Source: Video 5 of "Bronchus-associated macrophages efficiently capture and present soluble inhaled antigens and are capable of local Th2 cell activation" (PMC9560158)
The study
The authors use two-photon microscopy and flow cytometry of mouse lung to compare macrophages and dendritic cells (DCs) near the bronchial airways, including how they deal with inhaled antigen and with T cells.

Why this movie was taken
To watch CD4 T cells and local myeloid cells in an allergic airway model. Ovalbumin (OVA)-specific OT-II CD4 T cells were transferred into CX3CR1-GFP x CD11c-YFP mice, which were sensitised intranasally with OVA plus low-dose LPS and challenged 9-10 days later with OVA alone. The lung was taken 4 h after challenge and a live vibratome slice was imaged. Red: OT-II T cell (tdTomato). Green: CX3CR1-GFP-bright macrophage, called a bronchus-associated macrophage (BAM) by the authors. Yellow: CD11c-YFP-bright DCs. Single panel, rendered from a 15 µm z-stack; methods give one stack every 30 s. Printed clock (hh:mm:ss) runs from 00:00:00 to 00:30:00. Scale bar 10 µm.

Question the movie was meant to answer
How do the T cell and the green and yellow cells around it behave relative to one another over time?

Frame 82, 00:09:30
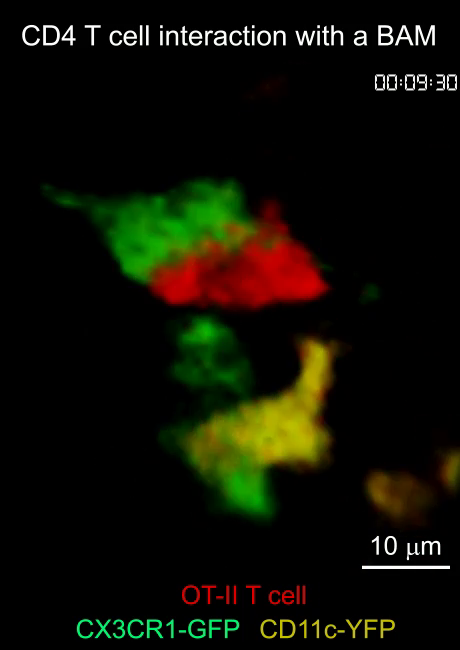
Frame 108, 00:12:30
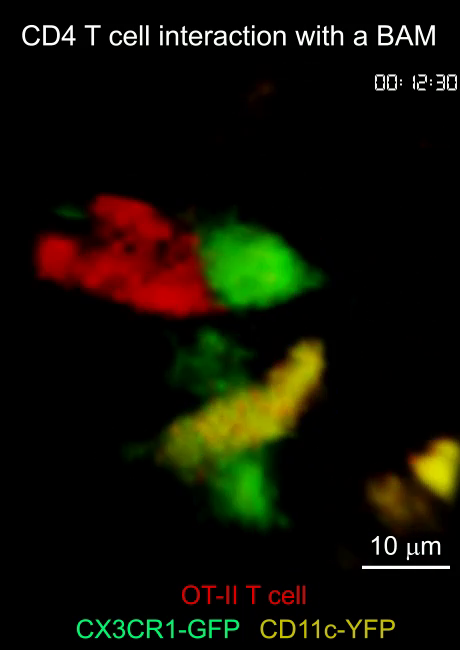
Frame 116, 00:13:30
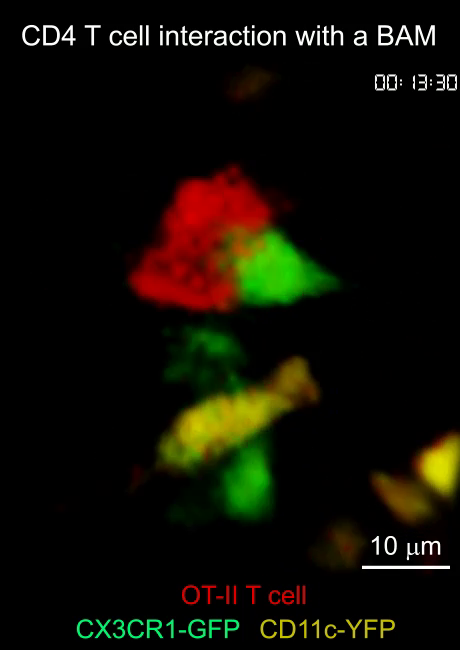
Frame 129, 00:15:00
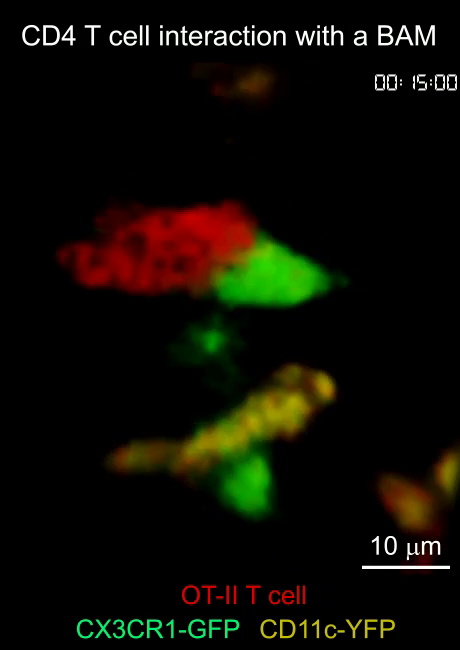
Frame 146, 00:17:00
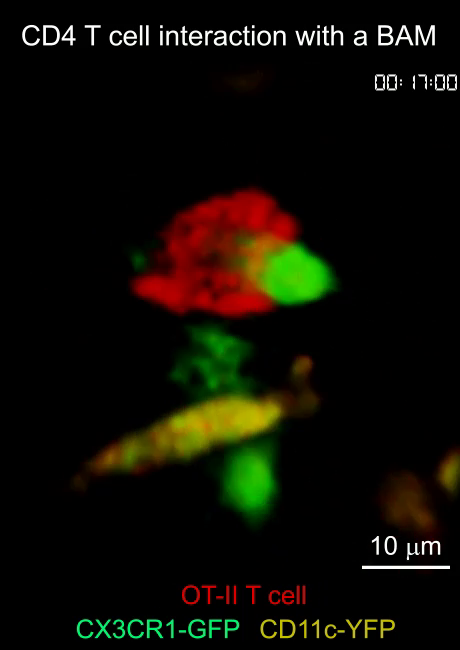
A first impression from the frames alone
The BAM may shuttle its cell body between fixed anchor sites instead of migrating around the T cell. Seen: the bright BAM body occupies two recurring stations, one until about 10:00 and again at 19:30-25:00, the other at about 11:00-18:30 and 26:00-30:00. On each return to the second station it has a similar wedge shape and a point in a similar place. Faint GFP persists or reappears at the vacated side (a small spot near the former thin process at 12:30; a spot at 16:00-17:00 where the BAM tip lies at 19:30). A faint apical process recurs at nearly the same place (18:30, 22:00, 25:00-25:30, 27:00-29:00) whichever station holds the body. Inferred: the macrophage keeps a fixed set of attachments and pours cytoplasm, perhaps its nucleus, between them. The notes describe flow along a process but not recurring stations or a third, apical site.

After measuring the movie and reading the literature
Lung macrophage body changes ends beside T cell
In one movie, a macrophage beside a mouse airway moved its body back and forth past the T cell it was touching, coming back close to its earlier place on the right but to a shifted place on the left, where its original thin process had gone.

What is missing comes first. This is one macrophage in one movie, with three changes of side and one return to each side. The left return does not fit fixed anchors, and the tests that would show an attachment (3D, membrane and nuclear labels) cannot be run on this flat rendering.

What is seen: the macrophage body lies left of the T cell until about 10 min, right from 11 min, left again from 19.5 min and right from 25.5 min. Bystander structures move too little to explain it. On the left, the second stay is 3.1 µm from the first, its tip 5.4 µm away, and outlines overlap 0.47 against 0.75 and 0.84 within stays. The thin process of the first left stay outlasts the departure by about three minutes and is then absent in 32 of 32 stacks, even after the body returns. One measurement pulls the other way: at 23-23.5 min the centroid is back at its first sideways position, though the tip is not and the T cell covers part of the cell.

On the right, one of one return is close: overlap 0.66 against 0.61 and 0.75 within, tips 0.7 µm apart in the clearest windows, but 1.7 µm over whole stays, about half of which could be drift. The apex point has a similar mean sideways position in four windows, but it scatters, shifts 2.5-3 µm and is missing at 12-17 min. So a full set of anchors is contradicted and a single durable site is possible, not shown.

In two of three transits the cell is seen stretched across or filled at both ends; the third is obscured. This argues against a rigid turn. Stretching is not specific: a 26 µm stretch at 2 min led to no move. The T cell takes the opposite side. Both cells share a lower border over part of its length, but not at its left part, and the T cell passes the upper border, so a tissue wall is only a suggestion. Who moves whom is untested.

None of four other movies shows a similar exchange, but only Video 6 has a T cell, no dedicated test was made, and the clean separation here (6.6-9.1 µm) lies inside the centroid range of other BAMs.

Figure 7E prints both sides without comment, and Figure 8 gives long tracks with small net displacement. Macrophages that elongate between competing arms and release one are known on patterned networks (PMC12757058). What remains is one tissue example beside a T cell; I claim nothing for BAMs in general.

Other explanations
1. Full fixed anchor set with shuttled cytoplasm (finding as written), about 8%. For: right tip return (n = 1), process seen at the right before arrival. Against: left process lost, left tip 5.4 µm off, apex shifts and is missing at 12-17 min.
2. One durable site (right tip and/or apex), about 17%. For: right return; apex x similar in four windows. Against: right tip unseen at 19-24 min (T cell covers it), whole-stay tip differs by 1.7 µm.
3. Occlusion makes the whole effect, about 5%. T cell pixels dim green; Volocity made the videos. It distorts 18.5-19, 24-24.5 and 28.5-30 min, but the unoverlapped frames at 11.5-12.5, 20-21.5 and 27-28 min still differ.
4. Rigid rotation, about 3%: against, stretched forms. A 3D test cannot be run on a flat rendering.
5. Two green cells, about 2%: against, continuous transfer at 10-11 min.
6. Other, about 5%. Whether the T cell pushes the BAM or follows it cannot be told with one pair; this cuts across all of these.

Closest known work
Nearest, PMC12757058 (opened): branched macrophages on patterned hexagonal networks and in zebrafish fin; model of competing arms with seesaw oscillations, and cycles in which the cell elongates, loses grip of one junction and snaps short. Same: elongation, competing ends, release of one. Left as new: one example in mouse lung tissue beside a T cell, with one return to a former site.
PMC7265309 (opened): dendritic cells enter several channels and retract loser arms; no return.
PMC8963880 (opened): dermal macrophages extend protrusions, most bodies immobile.
PMC5938291 (opened): islet macrophages anchored at vessels, probing without displacement.
PMC4521583 (search only; not opened): lung monocyte and macrophage motility.

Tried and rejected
Drift (two bystanders), repeated frames, rigid rotation (stretched forms) and occlusion as sole cause (clean frames) rejected. A sealed shared pocket was tested and came out mixed. Retained left process tested against control boxes and came out negative.

Tests not run: pixel-level drift-corrected overlap (only epoch-mean correction), a two-station detector in the other movies, a chance model for one return per side. Tests that cannot be run here: 3D rotation, nuclear and membrane tracking, BAM with and without a T cell in the same tissue. Compressed rendering with clipped black can hide thin processes.

